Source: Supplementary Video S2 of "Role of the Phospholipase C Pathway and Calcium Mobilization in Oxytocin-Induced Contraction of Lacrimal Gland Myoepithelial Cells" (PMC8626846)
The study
The authors examine mouse lacrimal gland myoepithelial cells, which lie around the acini and ducts of the gland, and test how they respond to the hormone oxytocin and what part calcium signalling plays. They use αSMA-GFP mice (C57BL/6 background), in which cells expressing α-smooth muscle actin are labelled with GFP.

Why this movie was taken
It is part of the basic description of the mouse line, before cells are isolated for culture. The surgically exposed exorbital lacrimal gland of a living, anaesthetised mouse was imaged by intravital multiphoton microscopy (20x water objective). Green is GFP under the SMA promoter; red is the Qdot 655 vascular label, injected retro-orbitally to show blood vessels. The paper does not explain the grey-white signal. No oxytocin or other stimulus is mentioned for this movie. Single panel, made in Imaris; printed clock 0 to 51 min; scale bar 50 µm. The small colour bar marked "Time" is not explained.

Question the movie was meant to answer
Which cells carry GFP in the intact gland, and how are they placed relative to the acini and the blood vessels?

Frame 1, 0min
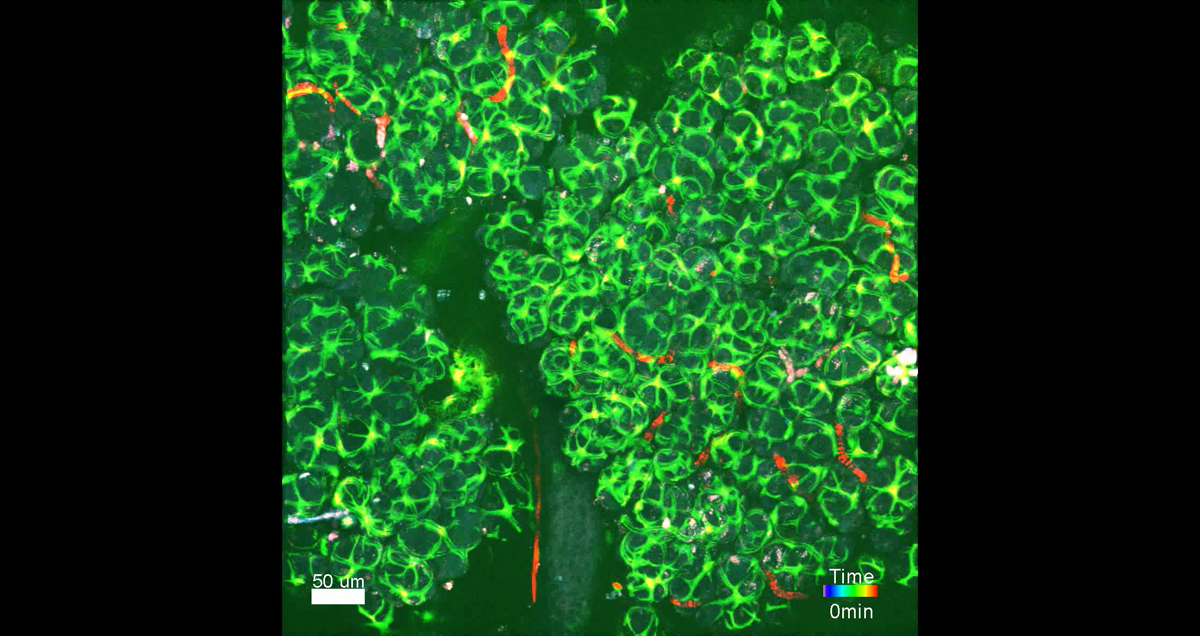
This is the tear-secreting tissue of a living mouse's exorbital lacrimal gland. Acinar cells release fluid and protein into small lumens that drain into ducts. Myoepithelial cells lie between the acinar cells and the basement membrane, and their α-smooth muscle actin is thought to let them squeeze or brace the acini. Oxytocin contracts such cells in the mammary gland, and in mouse lacrimal lobules it cut acinus area by about 20% (PMC6028591). No stimulus is mentioned here, so the movie tests where the SMA promoter is active and how those cells sit relative to acini and blood supply.

At 0 min, the GFP-positive cells are mostly stellate. Their bright bodies send tapering, branching processes around acini roughly 30 to 60 µm across, forming open baskets, while the enclosed acinar cells remain largely GFP-negative. Two stellate cells at the margin of the left lobule stand almost free, one with arms ringing a dark round profile. Qdot-filled capillaries run in short segments between acini, outside the baskets; cross-banding in some probably reflects blood cells excluding the plasma label, which would mean they are perfused. A wider GFP-poor tube in the connective tissue between lobules may be a duct or a larger vessel. The fuzzy GFP-bright patch nearby curves into a tube about 20 µm wide with a meshed GFP-positive wall and no clear Qdot inside. That could be vascular smooth muscle, since lacrimal mural cells also express SMA (PMC10216974), or a duct's myoepithelial wrap. The baskets look intact, but one frame cannot show whether they are contracting.

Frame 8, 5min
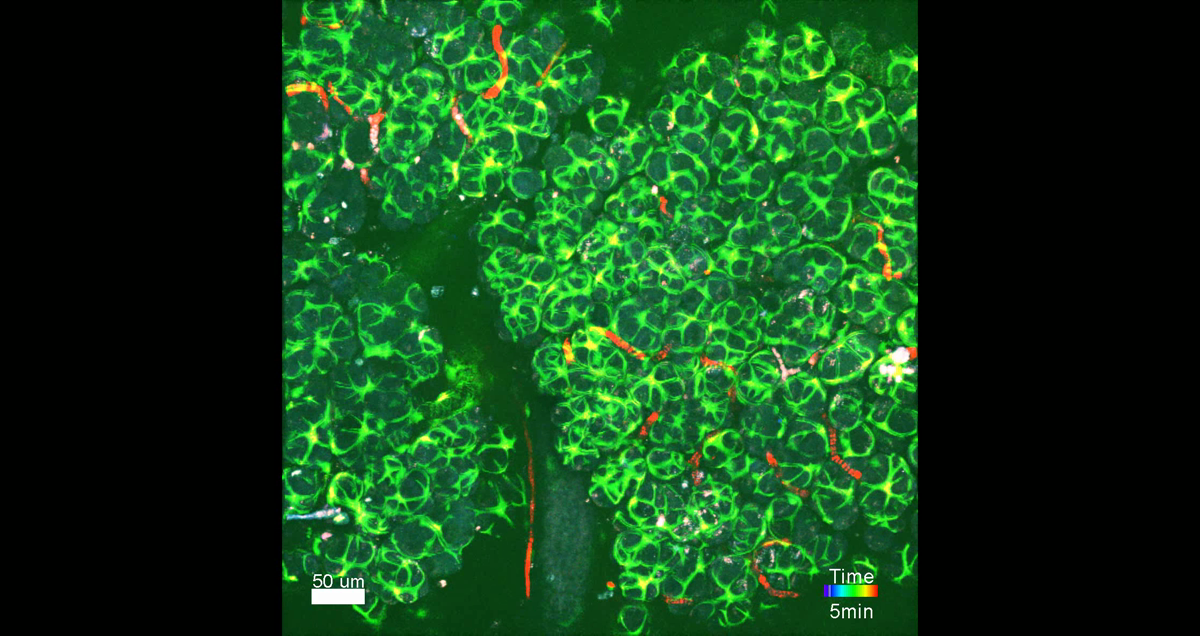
Without a stimulus, the myoepithelial cells hold their shape. The same stellate bodies keep the same branches around the same acini, and no acinus visibly shrinks. The whole lobule shifts by several micrometres together, which fits drift or breathing better than contraction, where processes would shorten and squeeze individual acini. Their actin is probably bearing resting tension, though the images cannot measure force.

More of the capillary bed is now visible. One vessel curves partway around an acinus in the right-hand lobule, hugging the outside of its basket, and another runs beside an acinus in the upper left lobule. Slight depth changes probably reveal these vessels, rather than new perfusion. Banding persists in several capillaries, consistent with continued blood flow. The fuzzy SMA-GFP patch dims, recovers and dims again, too fast and reversible for a promoter change.

The wide interlobular tube still lacks Qdot while its thin neighbour is filled, so I now doubt that it is a perfused blood vessel; a duct is more likely.

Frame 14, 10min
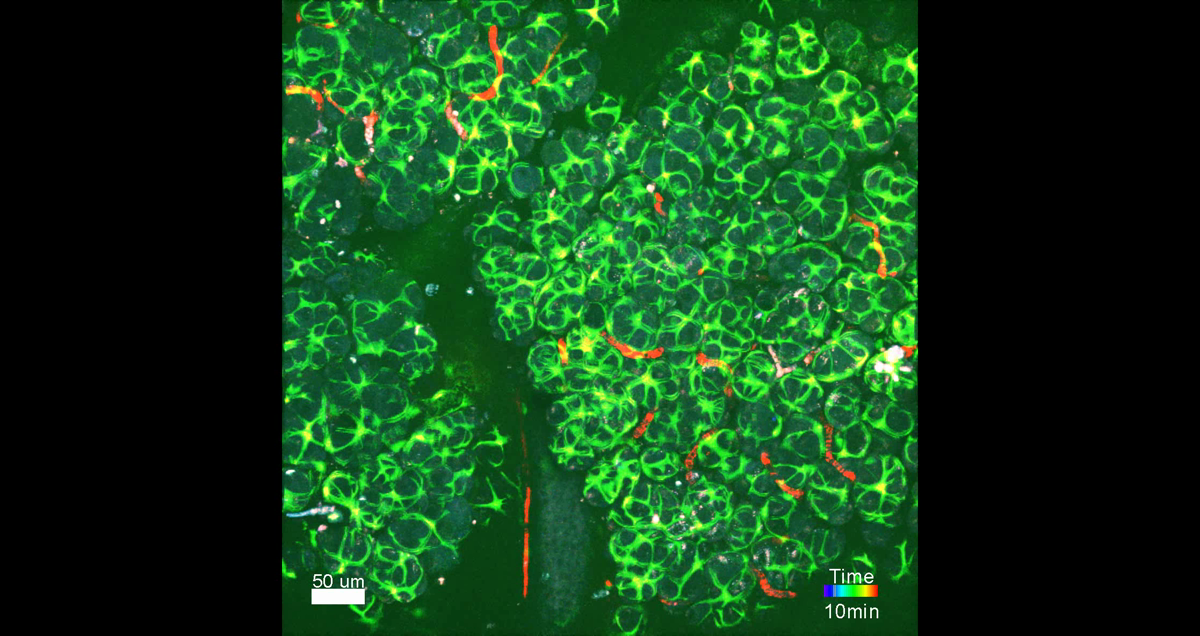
The myoepithelial network remains at rest. The stellate cells keep their branch points and the acini inside keep their size, while both lobules and the tissue between them slide about 5 µm the same way. Coordinated contraction would instead narrow individual acini and draw processes inward, so this weakens the case for spontaneous squeezing, though brief twitches between frames could be missed. The fuzzy SMA-GFP patch sinks almost to background by 10 min while the meshed tube it joins stays visible, as if its upper bend had left the imaged depth.

Among the capillaries, two Qdot-filled pieces beneath a large acinus in the central lobule join into one curved vessel cupping the outside of its basket. Meanwhile, the vessel that curved around an acinus in the lower part of that lobule loses most of its upper arc. Gains and losses together suggest a slight tilt or depth shift rather than vessels opening and closing. The short segments are thus probably parts of a continuous network weaving between acini, with myoepithelial cells lying between blood supply and secretory cells.

The thin vessel beside the probable duct behaves differently. From about 8 min a bright Qdot column forms in its dim upper half, and the column's trailing edge creeps along the vessel away from the fuzzy patch at roughly 10 µm per minute, leaving a Qdot-poor gap behind. Plasma and packed blood cells may be inching through an almost stalled vessel.

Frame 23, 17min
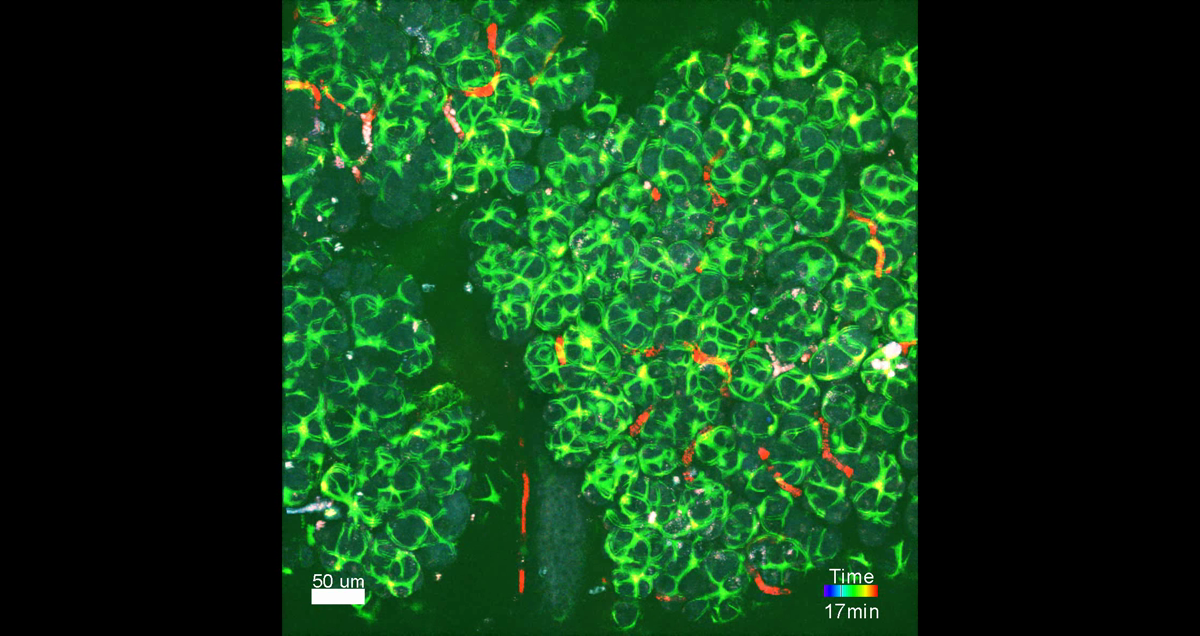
The myoepithelial cells still show no contraction. The same stellate cells brace the same acini, which keep their size, and the doubled outlines of some processes are probably motion during scanning.

The capillary picture keeps changing. The vessel cupping the large central acinus loses one end at about 11 min and is only faint fragments by 17 min. Its neighbour lengthens and thickens around the adjacent acinus, and from about 14 min another Qdot-filled vessel emerges between acini higher in the same lobule. The acinus above the fading vessel meanwhile shows its stellate cell's radiating arms more fully, so a different face of its basket is probably in view. That favours a slow depth shift. The emerging capillary also runs between acini, outside the baskets, and is itself largely GFP-negative, supporting the myoepithelial identity of most labelled cells.

Depth shift explains the thin vessel beside the probable duct less well. Its Qdot-poor gap travels on down the vessel, a second bright column follows, and both pass small fixed marks along the vessel at roughly 10 µm per minute. In mouse brain capillaries red cells move at about 0.4 to 1.4 mm/s (PMC7758475), thousands of times faster, so this vessel is probably close to stalled, although sampling every 44 s could mislead.

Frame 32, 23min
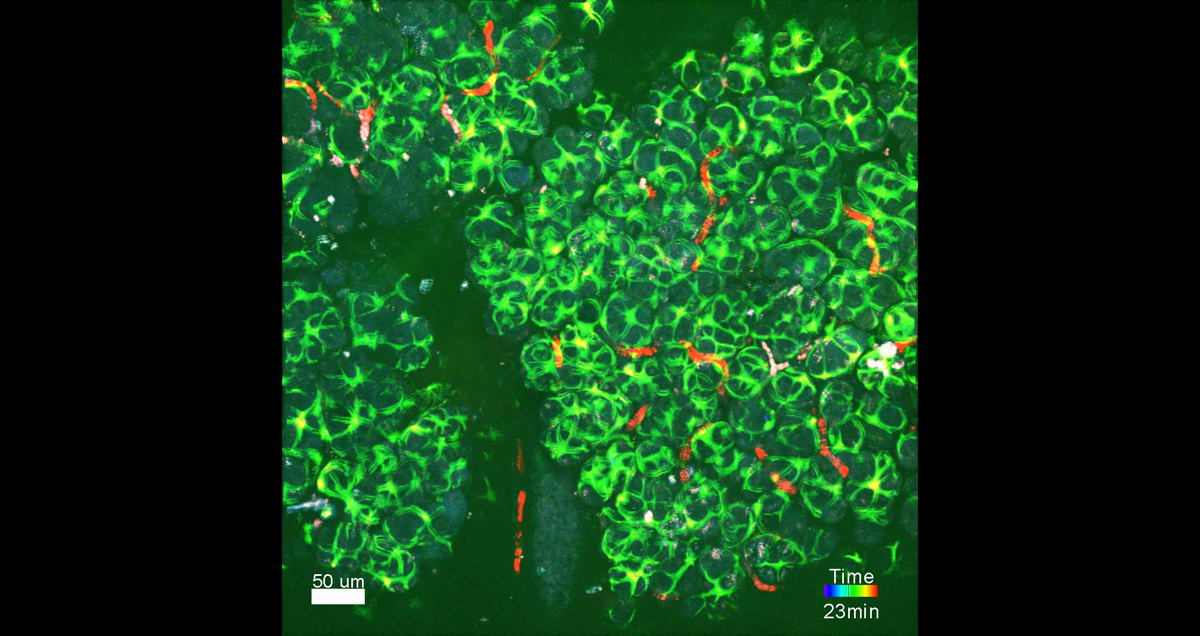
The myoepithelial cells remain uncontracted, while the gland's capillary route between them becomes clearer. In the upper central lobule, separate Qdot-filled pieces line up into one nearly continuous vessel threading between several acini. The lower pieces draw together first, then by about 23 min the upper end arcs around the outside of a stellate-celled basket, while a short side stub, probably a branch, fades. This supports a continuous network sampled in pieces. Cross-banding along the vessel again suggests blood cells in plasma.

The vessel under the large central acinus, nearly lost at 17 min, also returns as a solid segment. At the same time, the two stellate GFP-positive cells at the margin of the left lobule, whose arms once reached around acinus-like profiles, have lost most of those arms and show as spindly remnants that dim abruptly at 23 min. Opposite changes in separate structures fit a shift in the imaged depth better than capillary recruitment, though local flow changes remain possible. Where GFP and Qdot briefly overlap midway along the threading vessel, a myoepithelial process probably crosses it; a SMA-positive pericyte cannot be excluded.

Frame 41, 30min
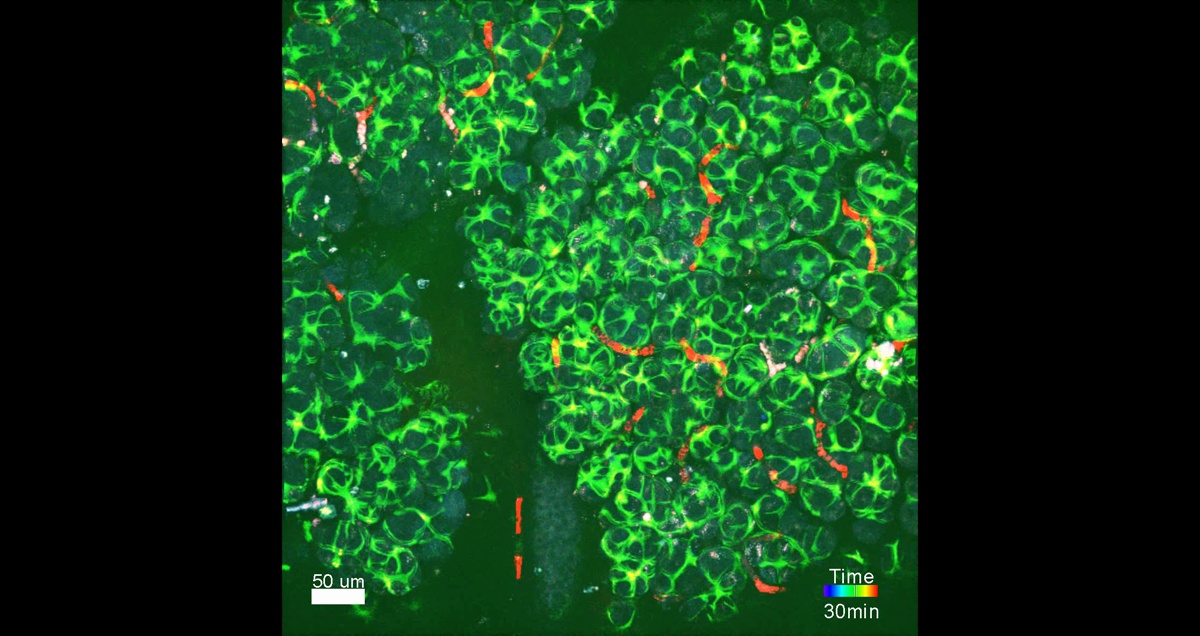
The myoepithelial cells are still bracing their acini without squeezing them. The large central acinus keeps its diameter and its stellate cell keeps its radiating arms, even as the capillary beneath it lengthens. By about 26 to 27 min that vessel again curves around the lower flank of the basket, regaining the end it lost earlier. Around the acinus low in the central lobule, the upper capillary arc that had faded by 10 min is also clear again by about 27 min. Such returns to the same path suggest lasting vessels re-entering the imaged depth, rather than new ones.

The vessel threading through the upper central lobule fills out along its upper arc, although a gap remains midway. A short Qdot-filled segment also appears in the left lobule near 28 to 29 min. The remnant of the stellate SMA-GFP cell at that lobule's margin is sharp again straight after its dip at 23 min and still visible at 30, so the dip was not loss of expression. Depth drift best explains these mixed changes.

In the thin vessel beside the probable duct, another long Qdot column slides down past the same fixed marks, emptying the upper end behind it. Slow creep of blood in a poorly flowing vessel fits this better than drift.

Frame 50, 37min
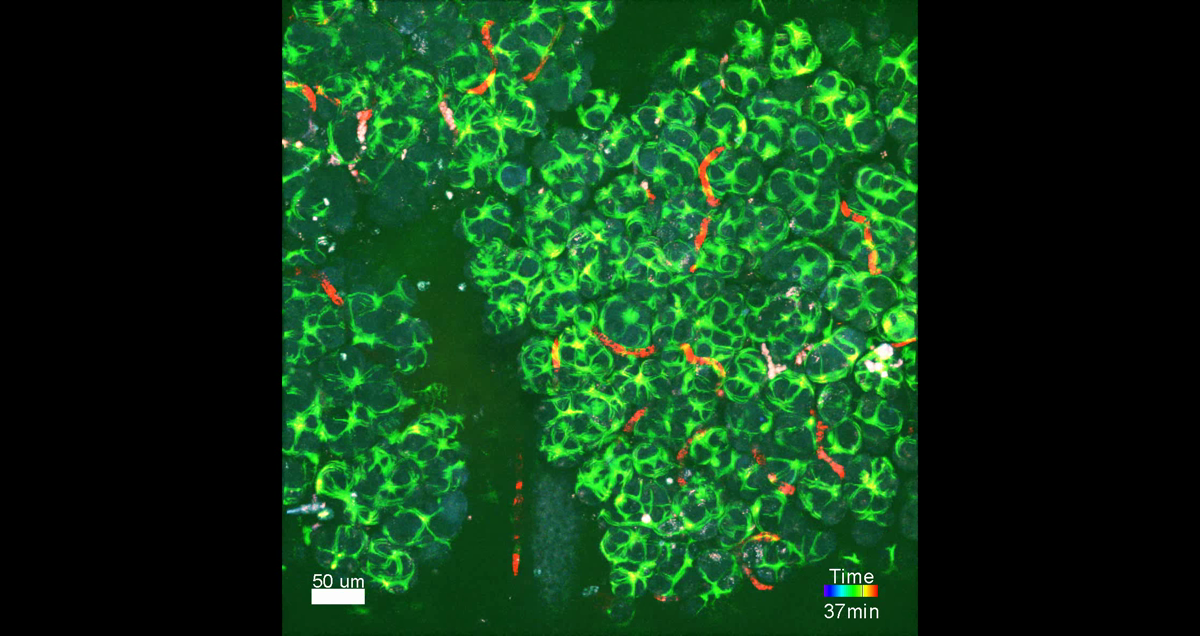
The myoepithelial cells still hold their acini at constant size. The one around the large central acinus changes most: from about 33 min its radiating arms fade, and by 35 to 37 min it appears mainly as a compact central body. True retraction of the arms should pull in or dimple the acinus, yet its outline and the capillary cupping it stay in place. More likely, the optical section now catches the cap of the basket, where the cell body sits, and misses the arms running down its sides.

Capillaries support that reading. Around the acinus low in the central lobule, the upper arc strengthens further, so Qdot outlines much of the basket's exterior, while a short segment nearby loses about half its visible extent. The left lobule's vessel lengthens, and both remnants of the marginal stellate cells dim to faint smudges by 37 min. The thin vessel beside the probable duct becomes beaded as its bright column breaks up and the pieces keep creeping the same way. Blood cells in nearly stagnant plasma would do this, though shallow sampling could add to it.

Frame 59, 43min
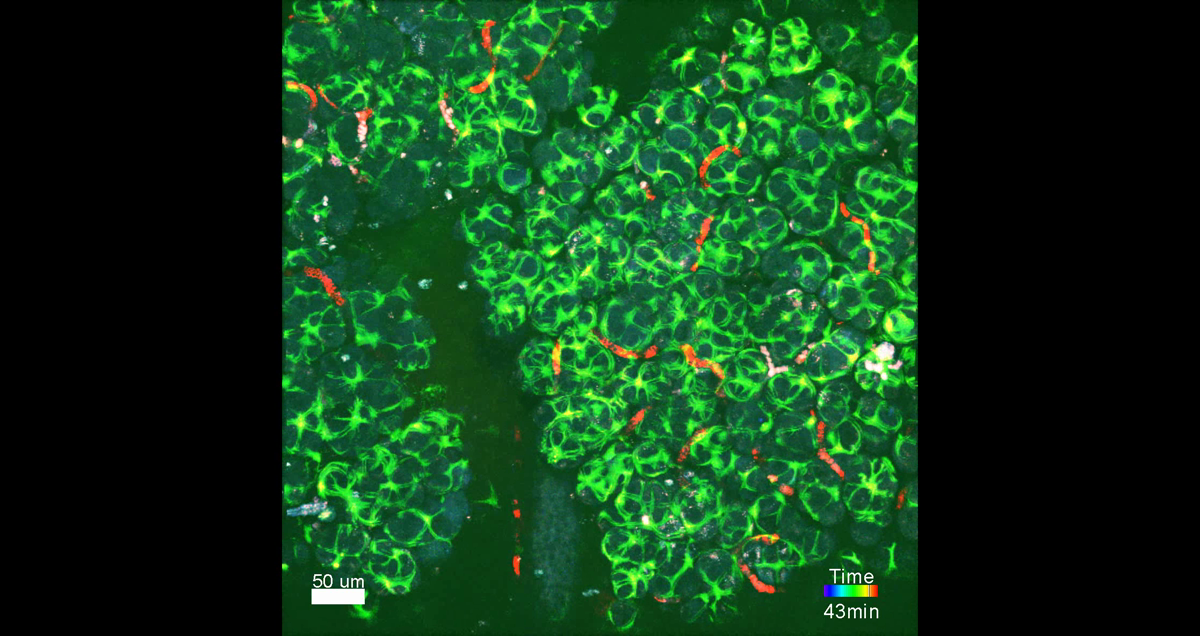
The myoepithelial cell on the large central acinus shows its arms again, which supports the idea that they had left the imaged plane rather than retracted. Its compact body dims after about 39 min, and by 43 min thin processes reach from it across an acinus of unchanged size. The remnant of the marginal stellate cell in the left lobule also returns from about 40 min.

Higher in the central lobule, the threading capillary loses its middle portion, while its upper end now arches over a neighbouring acinus whose stellate cell shows a full set of arms. Vessel and basket coming into view together, with the vessel on the outside, fits a shifting section through a fixed arrangement. The left lobule's capillary meanwhile lengthens and stays cross-banded, consistent with continued perfusion there. The thin vessel beside the probable duct is down to a few short pieces whose creep has slowed to a few micrometres per minute. Slow or sparse plasma flow now looks likelier there, with shallow sampling contributing.

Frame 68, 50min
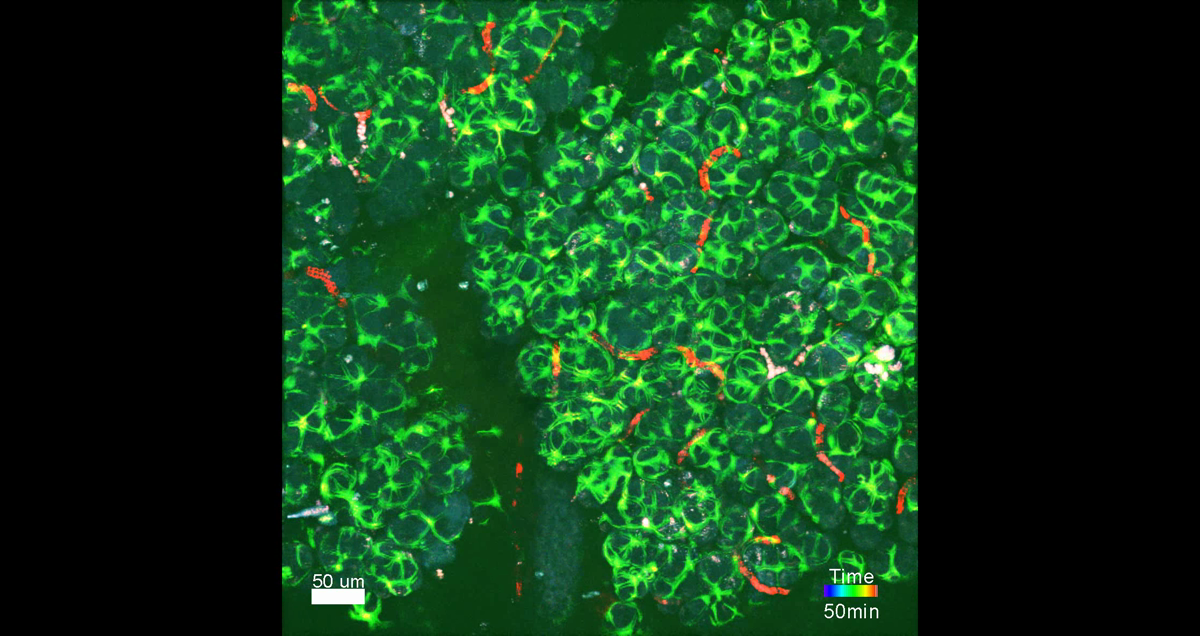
The myoepithelial cells end the recording much as they began, still bracing their acini without visible sustained contraction. Around the large central acinus, the arms crossing its face thin out again and the GFP-poor interior opens up, but the acinus keeps its size. Arms that come and go without deforming the acinus again point to a changing optical section through a stable basket.

Just above, the Qdot-filled capillary extends farther down the flank of the neighbouring stellate-celled basket, although a gap still separates it from the lower piece. The vessel beneath the acinus low in the central lobule fills out, and another emerges at the far edge of that lobule. Both marginal stellate cells of the left lobule are visible again, each as a body with one or two thin processes. They look spindly only because most of their arms have left the section; at 0 min they were star-shaped, so they are probably myoepithelial. In the thin vessel beside the probable duct, small Qdot columns creep again at roughly 8 µm per minute.

Nearly an hour without a known stimulus thus shows a resting arrangement: secretory cells inside, SMA-expressing baskets around them and capillaries outside. It cannot show whether the baskets would contract to oxytocin.

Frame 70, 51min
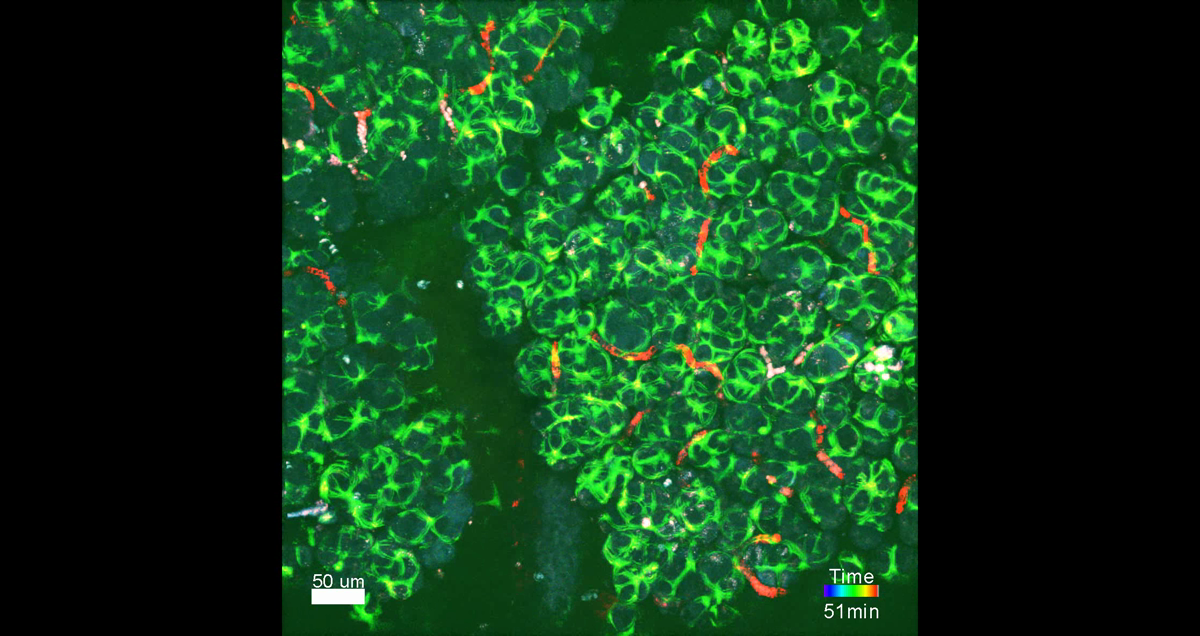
The myoepithelial cells finish at rest. In this last minute the GFP-positive baskets keep their layout, and the large central acinus keeps its size, with a GFP-poor interior ringed by processes and a Qdot-filled capillary beneath. Of the two marginal stellate cells in the left lobule, one dims but stays plain and the other fades to a faint streak. Both have come and gone before, so another small depth shift is likelier than lost expression. The thin vessel beside the probable duct shrinks to faint specks, which ends a long decline in its visible Qdot. With slow creep seen in it until now, failing local flow is a real possibility alongside depth.

The dark gaps inside several capillaries rearrange while the vessels stay put, as expected if blood cells are still moving through labelled plasma, although scanning motion could contribute. At the edge of the central lobule, one short capillary overlaps GFP along much of its length. A myoepithelial process probably lies over or under it, but a SMA-positive pericyte remains possible; a projected view cannot separate these.

